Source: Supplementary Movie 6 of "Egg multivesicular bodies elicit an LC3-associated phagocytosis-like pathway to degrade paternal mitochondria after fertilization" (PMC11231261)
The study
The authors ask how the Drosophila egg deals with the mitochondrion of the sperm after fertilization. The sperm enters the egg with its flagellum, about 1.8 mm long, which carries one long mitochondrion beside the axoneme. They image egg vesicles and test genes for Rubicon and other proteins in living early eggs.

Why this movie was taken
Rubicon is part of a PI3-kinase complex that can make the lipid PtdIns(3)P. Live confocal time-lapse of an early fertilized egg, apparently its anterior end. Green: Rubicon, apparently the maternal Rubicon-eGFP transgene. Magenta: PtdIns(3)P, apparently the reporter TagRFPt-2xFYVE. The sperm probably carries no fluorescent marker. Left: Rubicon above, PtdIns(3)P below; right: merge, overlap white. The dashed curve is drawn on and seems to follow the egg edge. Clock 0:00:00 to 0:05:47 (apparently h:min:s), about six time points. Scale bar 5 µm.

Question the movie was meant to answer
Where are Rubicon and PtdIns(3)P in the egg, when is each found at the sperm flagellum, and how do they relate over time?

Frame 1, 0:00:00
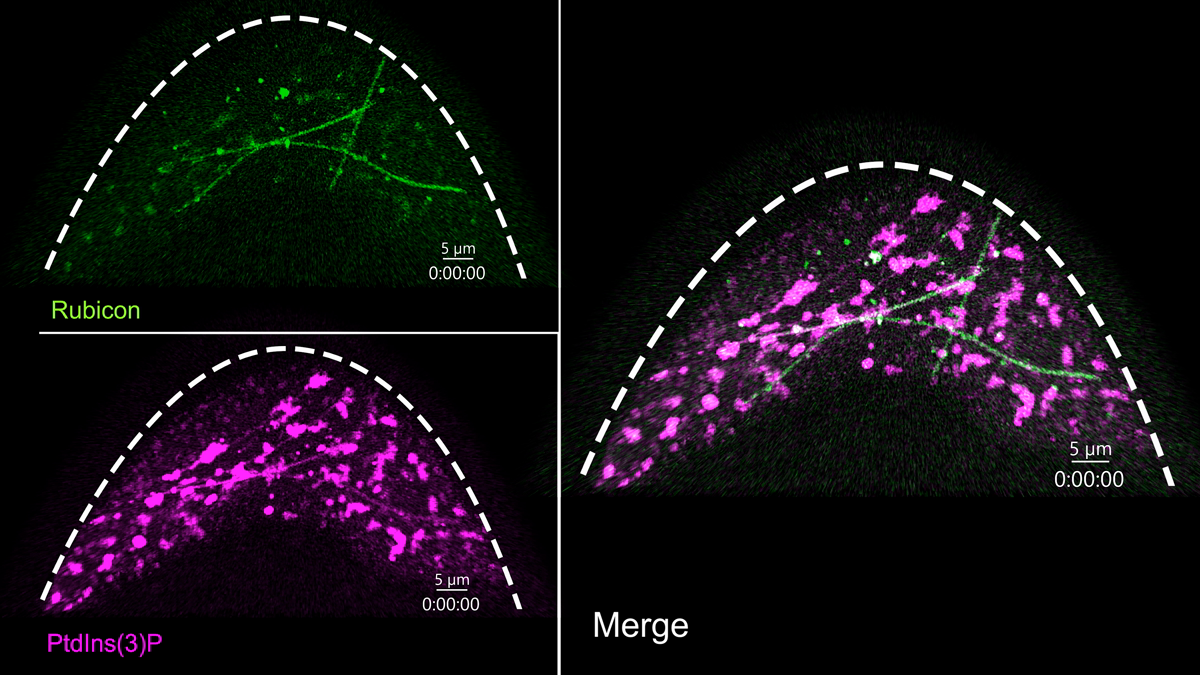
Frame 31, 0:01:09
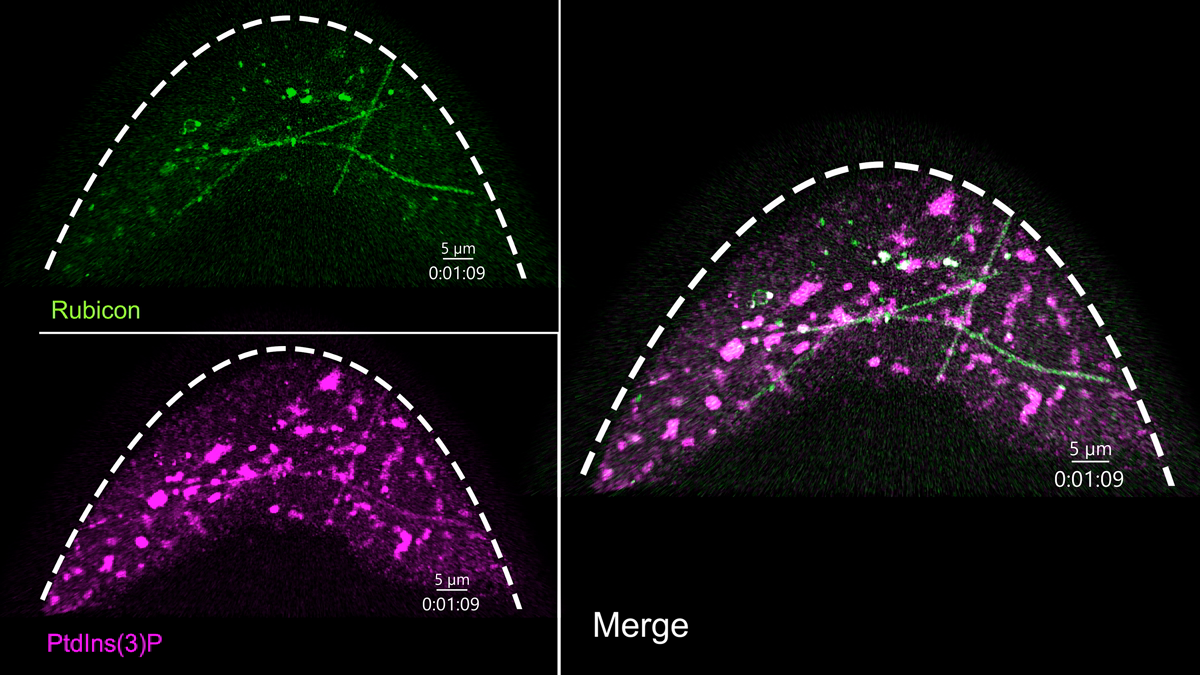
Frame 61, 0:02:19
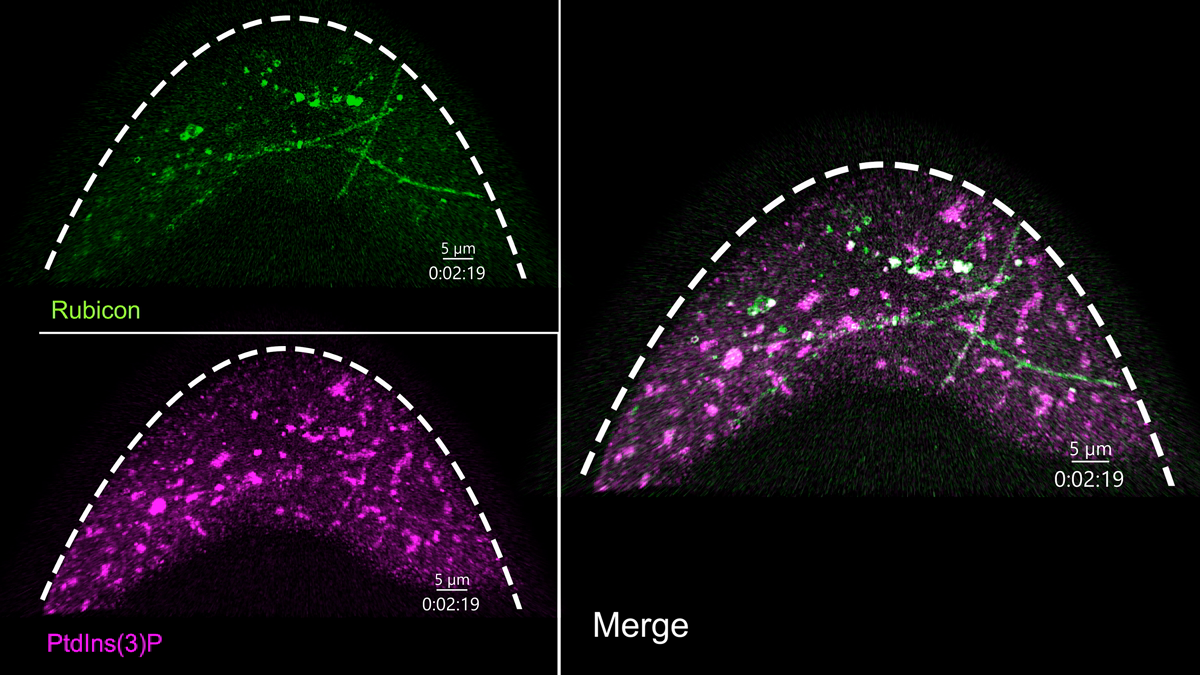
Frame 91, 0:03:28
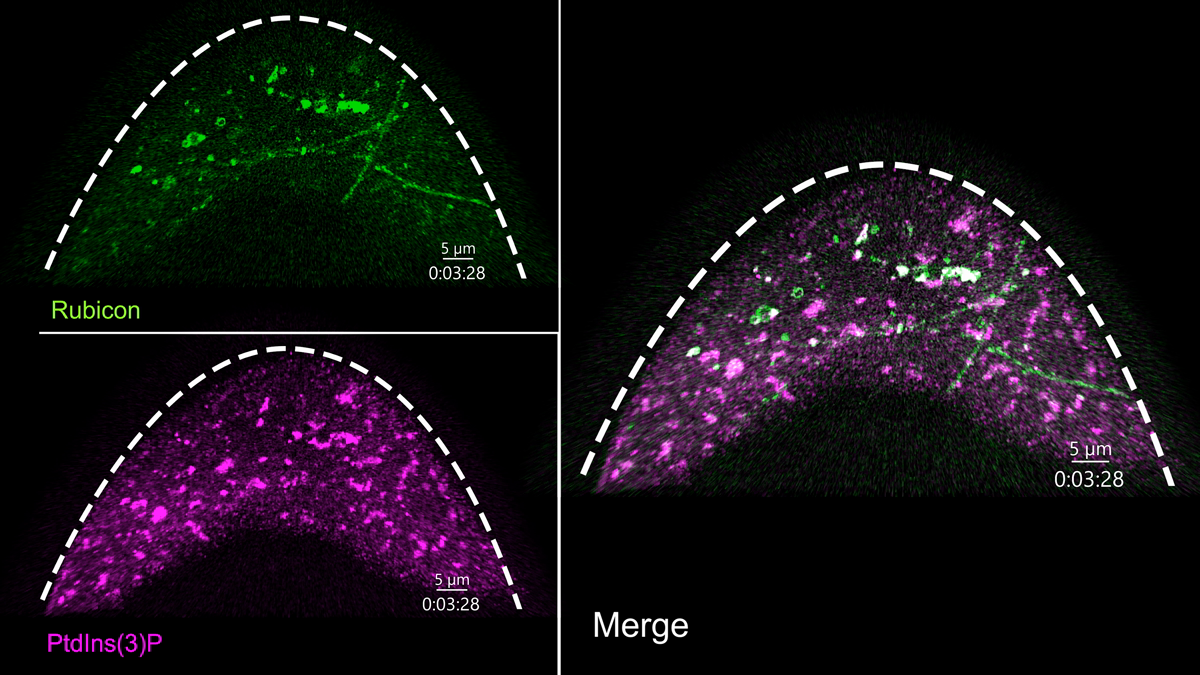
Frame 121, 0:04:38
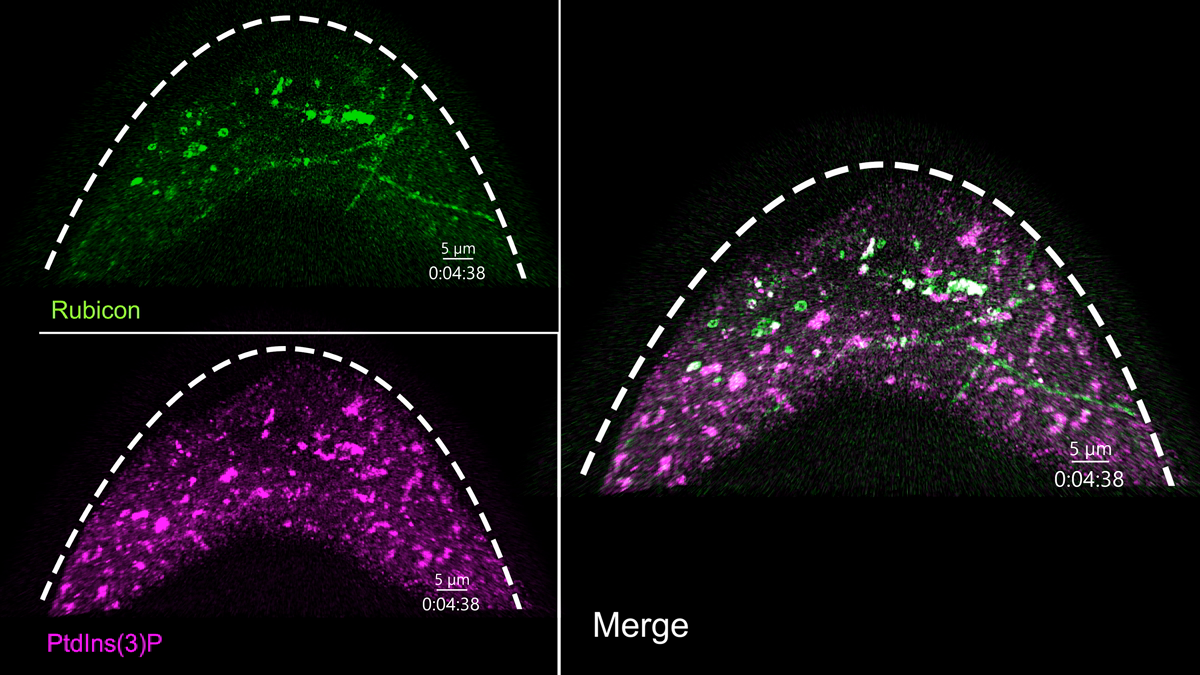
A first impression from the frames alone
The tail loses its PtdIns(3)P line while Rubicon stays. Seen: the flank stretch keeps a clear Rubicon line to the end, while its faint lipid line weakens by 0:02:19 and is later undetectable. The long stretch goes from strongly double-positive to mainly faint, beaded Rubicon. Loss of one signal on the same stretch is hard to explain by focus alone, although the weaker lipid line would disappear first. Inference: Rubicon may outlast active Vps34, a phosphatase or PIKfyve may consume the lipid, or another coat may block FYVE access. This could mark a switch from a lipid-making stage to a later stage of tail processing.

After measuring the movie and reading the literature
Sperm-tail lipid fades on some stretches, Rubicon stays
In one fruit-fly egg filmed for about six minutes just after laying, two of four measured stretches of the sheath around the sperm tail lost their signal for the lipid PtdIns(3)P faster than they lost Rubicon, a part of the lipid-making complex, while two other stretches showed no such separation.

First, what is missing: only this movie pairs Rubicon with the lipid, so the finding rests on one egg, six time points and four stretches. There is no bleaching control, no raw stack and no perturbation.

After fertilization, egg vesicles carrying Rubicon wrap the fly sperm tail. Rubicon belongs to the kinase complex that makes PtdIns(3)P. The question was whether sheath can lose the lipid and keep Rubicon.

Two of four stretches do. On the flank, Rubicon falls from 125 to 79 units with unchanged width, while lipid falls from 49 to about 2. A lipid line reduced only as much as Rubicon would have read about 28; -2 was measured. With vesicles masked, the lipid-to-Rubicon ratio falls from 0.33 to 0.04 on the flank and, after an early rise to 0.49, to 0.04 on the crossing stretch. Without masking, the crossing stretch is near proportional from start to end (0.42 to 0.35). The two parts of the long stretch show no selective loss; both signals weaken and double-positive beads remain. The first reader's description of that stretch is not supported.

Movie 5, another egg without a Rubicon marker, shows the lipid line itself fading: 159 to 20 in about seven minutes, on the one of two stretches that has a sustained line, while the mitochondrion falls only from 214 to 182. Nearby vesicle peaks fall from 138 to 117, but the regional mean falls from 41 to 25, and the line partly rebounds later.

The main rival is an egg-wide change. In Movie 6, vesicle lipid falls 45% in the first 2:19, and 43-45% around the flank itself, while diffuse reporter rises. This can explain part of the loss. It does not readily explain why the flank line keeps fading after vesicles level off. Bleaching and clipping may exaggerate the fading in Movie 5.

My reading, at about 55%, is a true loss of accessible lipid on some stretches. The cause is untested: the kinase may stop, the lipid may be consumed, or a coat may hide it.

The paper reports both markers at time zero and no flagellar lipid without Rubicon, but I found no mention of the loss; Supplementary Fig. 5 does not address it. Fig. 5d shows one Rubicon tail without visible lipid, uncommented. PtdIns(3)P waves that end are established on worm phagosomes (PMC3260314). What remains new is narrow: on two of four stretches in one egg, Rubicon outlasts the lipid.

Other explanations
1. Egg-wide fall or redistribution of PtdIns(3)P or probe, by development, handling or light (about 25%; may also add to the main explanation). For: vesicle lipid -45%, diffuse signal up; Movie 5 regional means fall. Against: flank line continues after vesicles level off; the long stretch has no selective loss; Movie 5 vesicle peaks near the tail keep 85% while the line keeps 13%.
2. Bleaching of the red reporter plus haze and display clipping hiding a weak line (about 15%). For: lipid line starts weaker; Movie 5 background is clipped to zero; no bleaching control. Against: mean lipid-panel signal in Movie 6 is steady, 35-37; the injected line is recovered.
3. Focus, drift or channel lag (about 3%). For: stretches move several micrometres. Against: Rubicon remains sharp; a +/-5 px search at frame 151 gives 3.
4. Green bleed-through making the early lipid line (about 2%). Against: late Rubicon line has no lipid counterpart; the second bright mitochondrion in Movie 5 mostly reads near zero in the lipid panel (brief 57 at frame 61).

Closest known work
NEAREST: PMC3260314 (opened by search terms), C. elegans apoptotic-cell phagosomes. Same: 2xFYVE shows an early PtdIns(3)P wave (10-15 min) that ends, then a weaker second wave; PIKI-1, VPS-34 and MTM-1 set the timing. Differs: no Rubicon, not a sperm sheath. Left as new: Rubicon kept while the lipid is lost, on 2 of 4 stretches of one egg.
PMC10227080 (opened by search terms), Drosophila glial LAP: Rubicon needed, mainly on Rab7-positive vesicles; cites two waves of Vps34 activity. No live Rubicon-versus-lipid course in the passages read.
PMC13155314 (opened by search terms), macrophage LAP: RAB5c supports Rubicon complex and PI(3)P on phagosomes. No Rubicon-kept, lipid-lost state in the passages read.
PMC11231261 (source, opened): presence and Rubicon requirement, not the loss.
PMC10874384 (search listing only): worm paternal mitochondria, stepwise ALLO-1.

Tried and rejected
Upward brightness rescaling: rejected. Proportional fall at the flank: rejected by the injection check. Channel displacement: rejected. Green bleed-through: the Movie 5 merge leaves a residue of about 40 on a bright mitochondrion that is mostly absent in the separate panel, so the merge was not used there. Loss on every stretch: rejected. Vesicle contamination: masking strengthens the crossing result and leaves the long stretch undecided, with few pixels and wide intervals. Egg-wide decline: not excluded as a contributor. Limits: compressed, display-scaled pixels, saturated vesicles, hand-placed trace ends, one egg. Source text was fetched early, alongside the first measurements rather than after them.

